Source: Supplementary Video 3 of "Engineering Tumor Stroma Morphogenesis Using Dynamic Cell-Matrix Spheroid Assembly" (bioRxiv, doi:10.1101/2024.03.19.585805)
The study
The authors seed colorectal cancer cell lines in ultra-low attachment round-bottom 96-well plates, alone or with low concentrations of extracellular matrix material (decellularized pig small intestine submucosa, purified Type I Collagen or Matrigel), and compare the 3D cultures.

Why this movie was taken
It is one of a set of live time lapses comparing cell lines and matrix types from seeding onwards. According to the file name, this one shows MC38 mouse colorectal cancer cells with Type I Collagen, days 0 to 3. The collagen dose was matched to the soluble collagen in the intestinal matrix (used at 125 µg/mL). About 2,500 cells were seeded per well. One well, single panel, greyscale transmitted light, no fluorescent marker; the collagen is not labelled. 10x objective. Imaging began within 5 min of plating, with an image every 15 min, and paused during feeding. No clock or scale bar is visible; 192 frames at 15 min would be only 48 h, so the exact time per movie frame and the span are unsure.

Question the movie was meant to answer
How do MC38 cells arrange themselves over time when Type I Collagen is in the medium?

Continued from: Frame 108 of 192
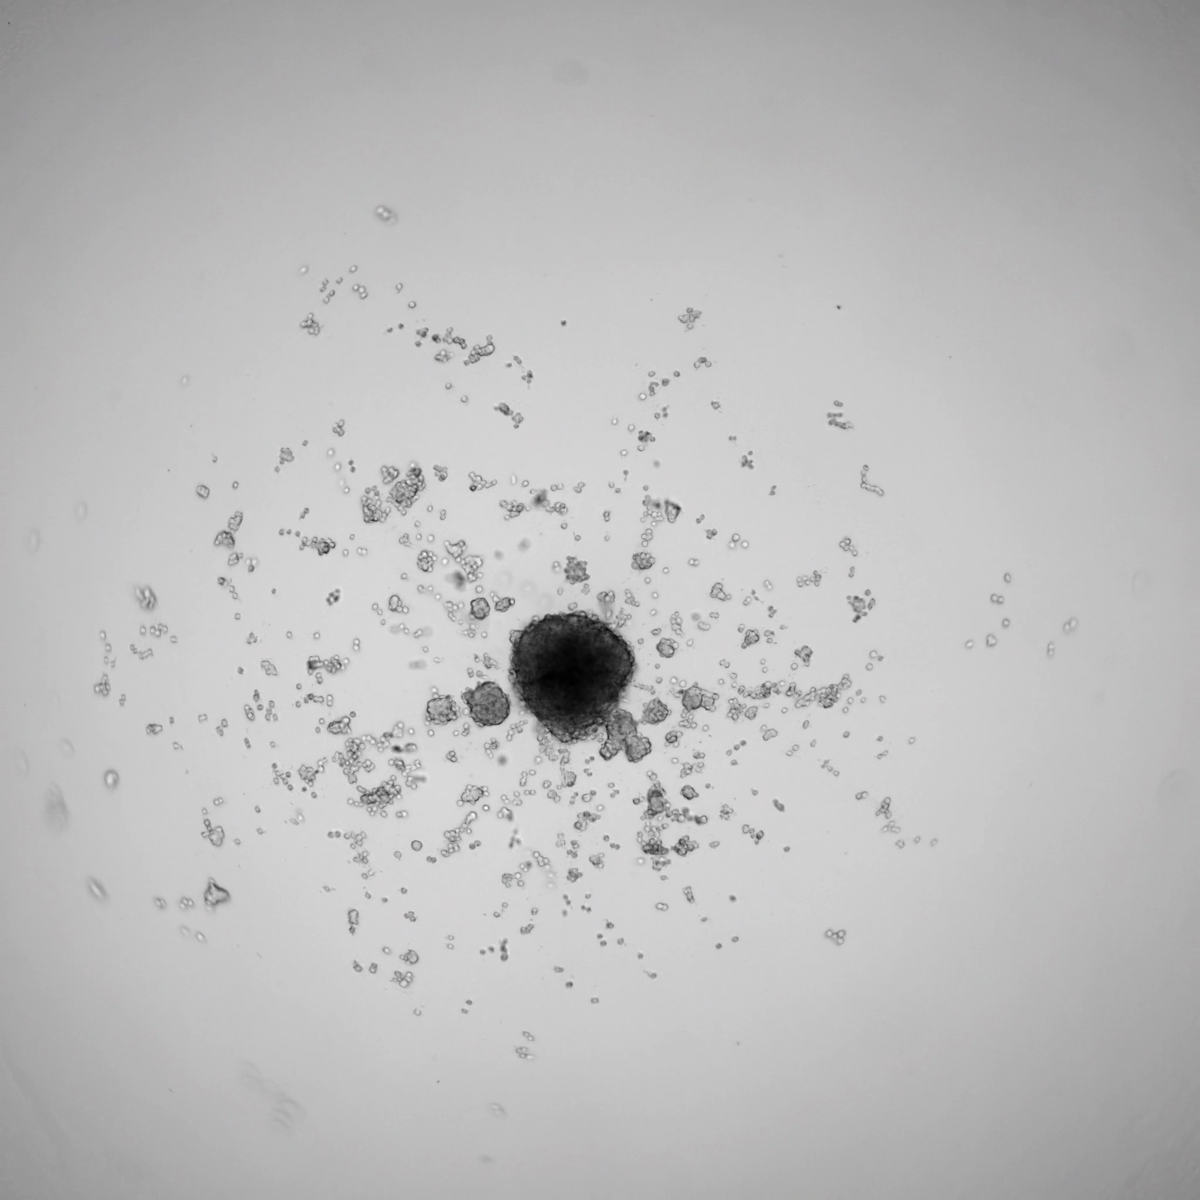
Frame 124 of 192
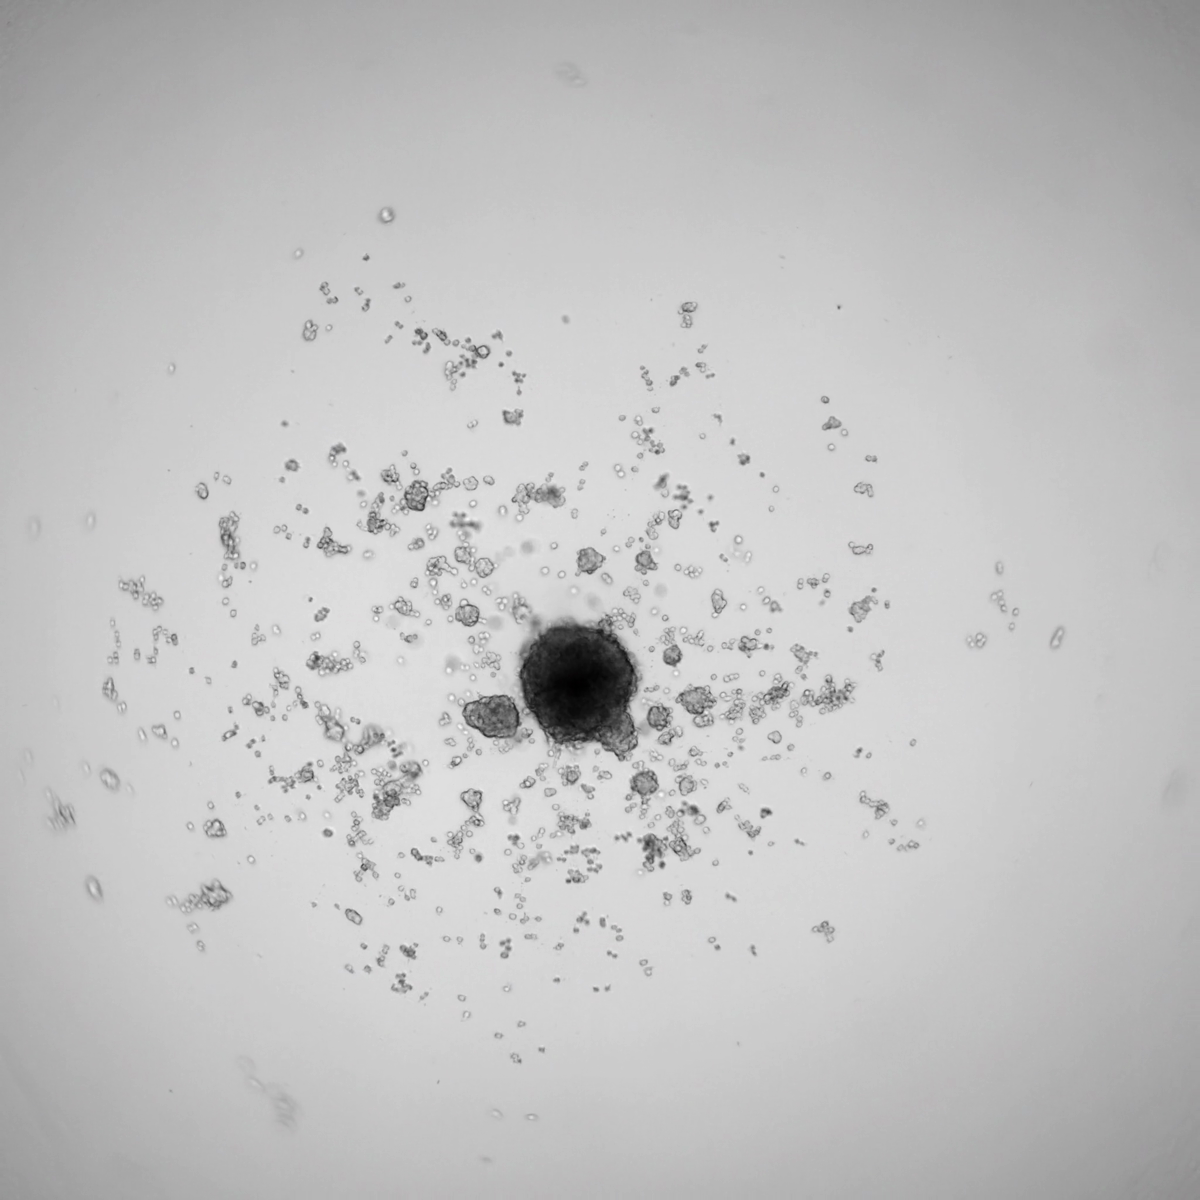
The MC38 aggregates are now fusing in two places around the spheroid, and these contacts mature faster than new ones form. Over nominally four hours, the trailing disc touched the lower-left aggregate early on, then their neck widened until the pair became one egg-shaped body. The lobed appendage below right also filled its notches and drew up into a short cone on the spheroid. This is continued tissue flow under adhesion and cortical tension. The pair merged over less time than the larger right shoulder needed, as expected if small aggregates have less tissue to rearrange.

The lower-left body nevertheless remains separated from the spheroid by a narrow gap. Near contact is therefore not enough: fusion probably waits for direct cell contact, and any collagen spanning the gap is not closing it quickly.

The spheroid has become slightly smaller and rounder, consistent with continuing compaction. Farther out, an elongated clump below right rounded into a compact disc and the upper-left cluster tightened, while many single cells stayed uncollected.

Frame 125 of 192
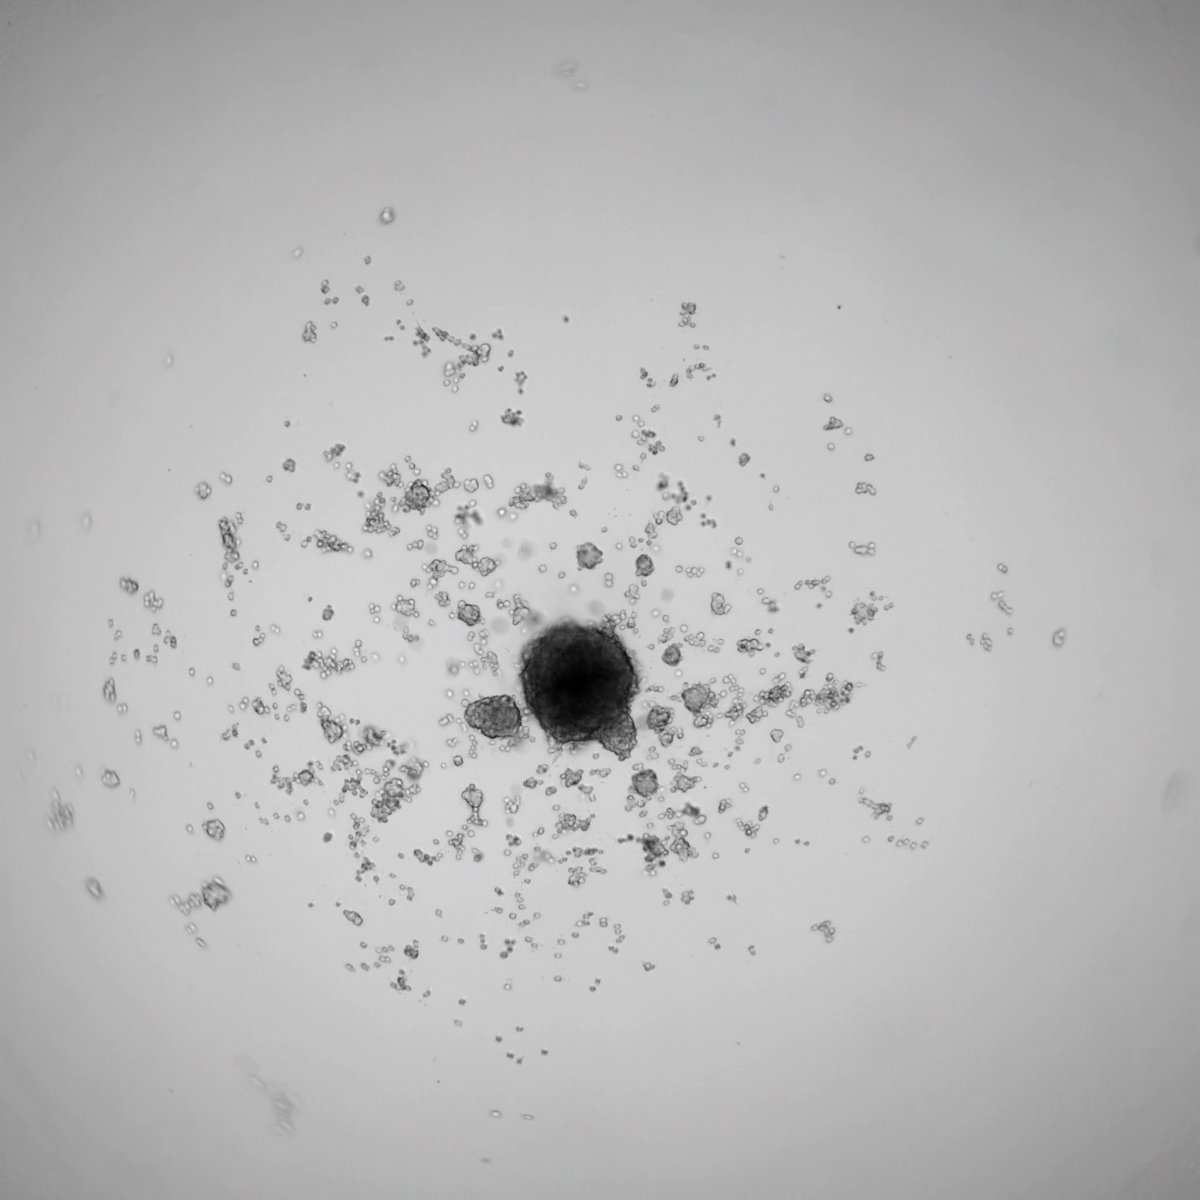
The MC38 culture shows no new event in this step. The spheroid, its attached cone and the egg-shaped body barely change, and the gap between the egg-shaped body and the spheroid is essentially the same, so contact has still not matured into fusion there.

Around them the fringe keeps up its usual movement. The dark clump above left of the spheroid bends from a bar into an arc, its neighbour fans out, and many small groups turn or shift by about a cell diameter. The fringe moved as much in the frames just before, so neither a fluid disturbance nor lost time is needed to explain it. Small groups with few contacts can rearrange within one frame interval, nominally 15 min, while broadly joined cells in the larger bodies keep their places.

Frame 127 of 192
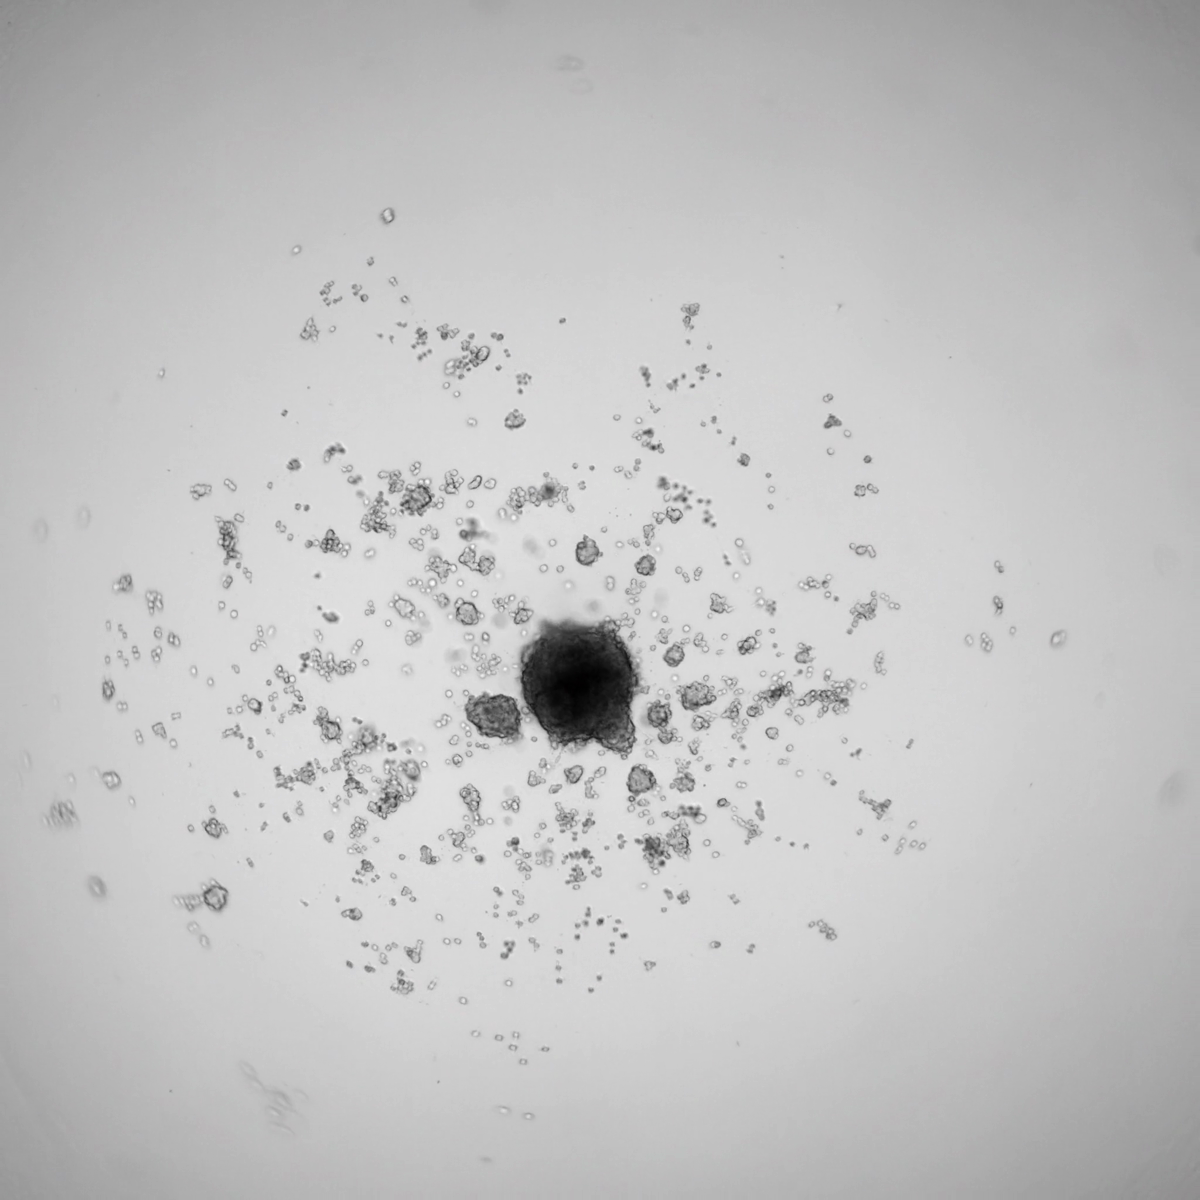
The MC38 spheroid continues to absorb the cone below right, while blurred cells collect over its upper side. The cone is shorter and broader, with its right side nearly continuous with the spheroid, as expected from fusion. A blurred clump beside the upper-left margin darkened, and by this frame a hazy, irregular cap flattens the formerly round top. The blur places these cells above or below the focal plane, so whether they are attaching to the spheroid or only overlapping it in depth cannot be told here. A slight roll, bringing up material already attached behind the spheroid, would look much the same and could also alter the cone.

In the fringe, small groups go on rearranging at their ordinary rate: one above left of the spheroid gathers into a lump, and a tailed clump below shortens. The egg-shaped body remains separate, so proximity alone still does not produce fusion.

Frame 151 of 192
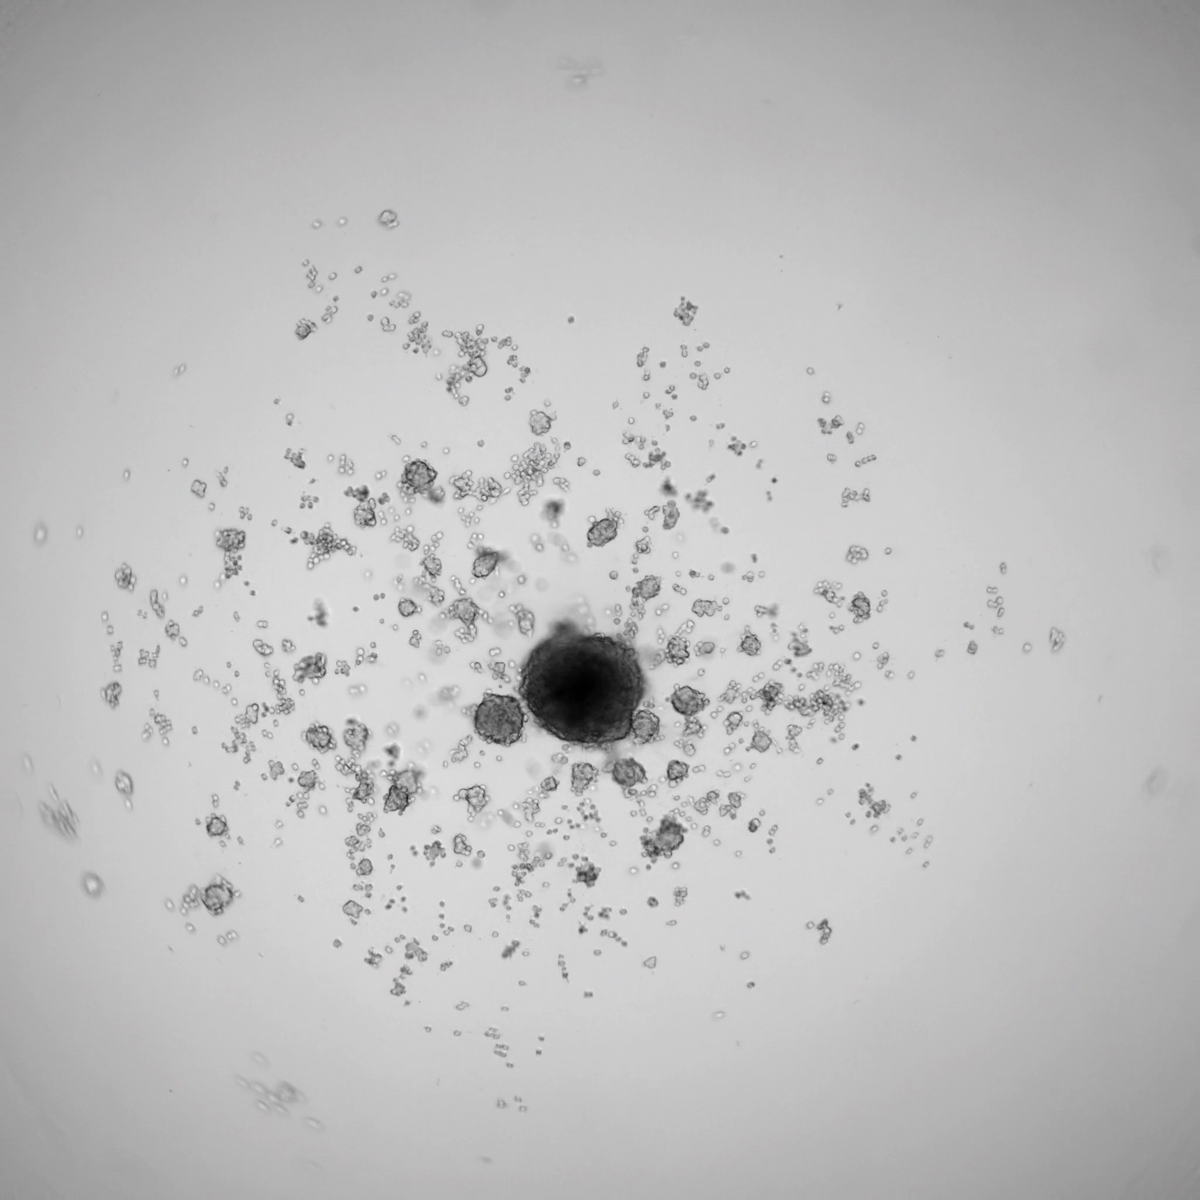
The MC38 spheroid has finished absorbing the cone and returned to a nearly round form while smaller neighbours dock against it. Over nominally six hours, the cone spread into the lower-right margin and the spheroid became slightly broader. Incorporated cells, perhaps with division, may now offset the earlier shrinkage from compaction.

The egg-shaped body rounded into a sphere and closed most of its gap. It now meets or almost meets the spheroid, but the deep cleft shows no real fusion. A small aggregate at lower right has also moved into apparent contact. The hazy cap condensed into a blurred knob above a smooth upper edge, favouring separate cells in depth over a simple tilt.

In the fringe, many loose groups have tightened into distinct discs. Collection is not uniformly inward, however: several aggregates above the spheroid drifted gradually outward by a few cell diameters. That argues against one contracting collagen network or simple sliding toward the centre, and suggests local pulling or weak fluid drift instead.

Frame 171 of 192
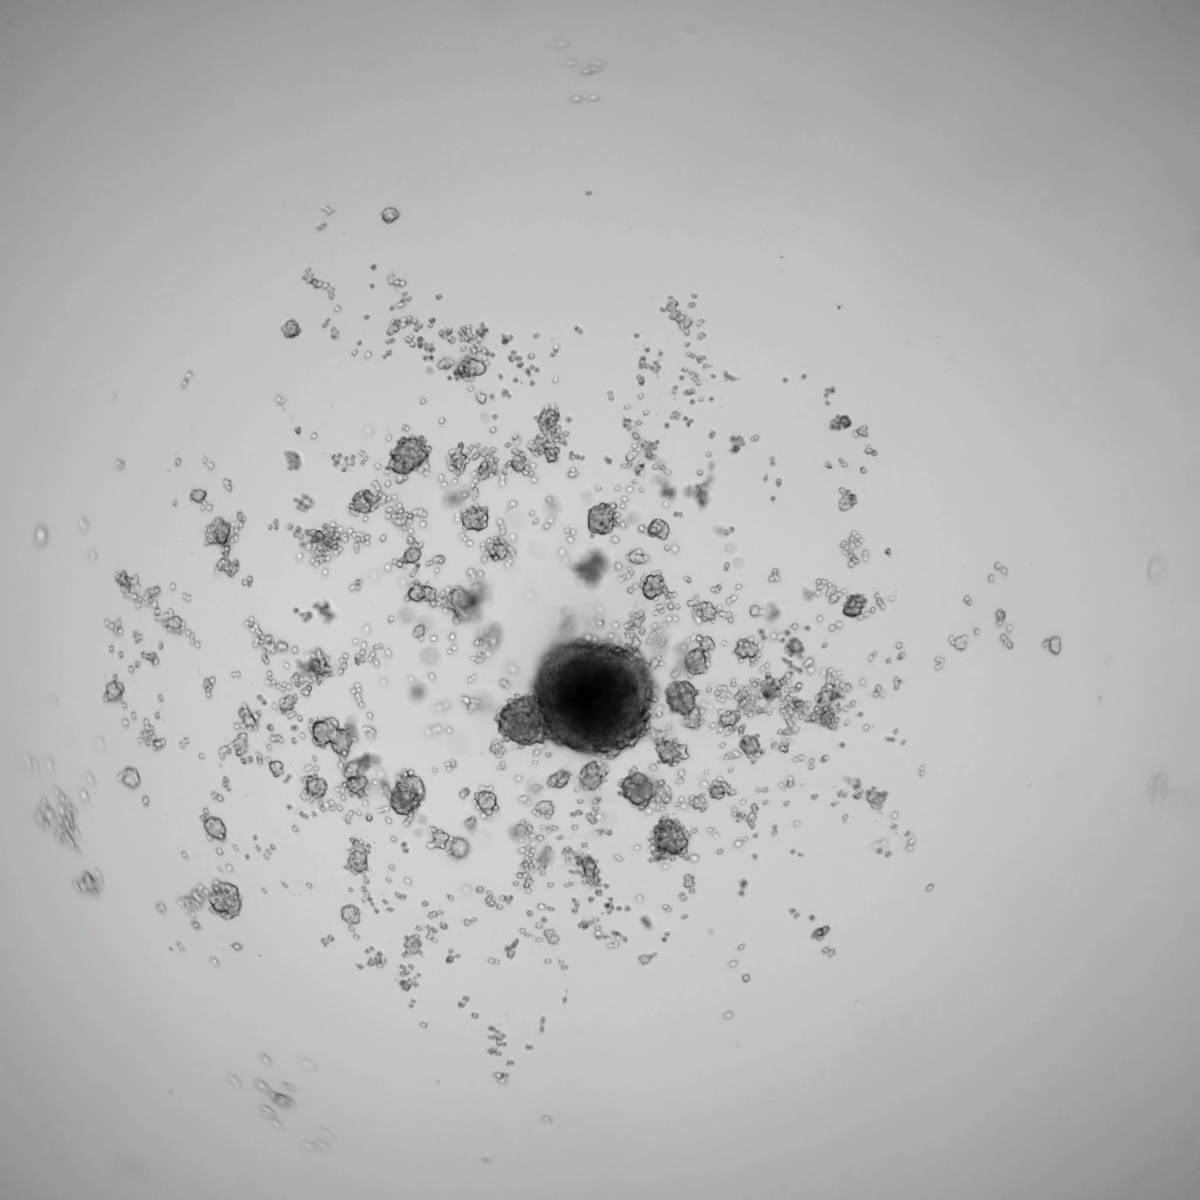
The MC38 spheroid now seems to be joining its largest satellite, having already absorbed a smaller one. The small aggregate docked at lower right flattened into a corner of the spheroid within nominally two hours, and that corner then smoothed away. The formerly egg-shaped body moved in more slowly and now meets the spheroid along a broader border, its facing side flattened. Clefts remain above and below, so this is probably early fusion, although overlap in depth could exaggerate it. The smaller aggregate's faster absorption again fits tension-driven flow with less tissue to rearrange.

Not everything lying against the spheroid is attached. The blurred knob left the upper edge, moved outward and gathered with another blurred clump, so these cells were never incorporated; they were probably weakly bound or merely overlapping in depth.

In the fringe, neighbouring groups keep fusing into larger discs while several above the spheroid still drift outward, further weakening the idea of well-wide collagen contraction.

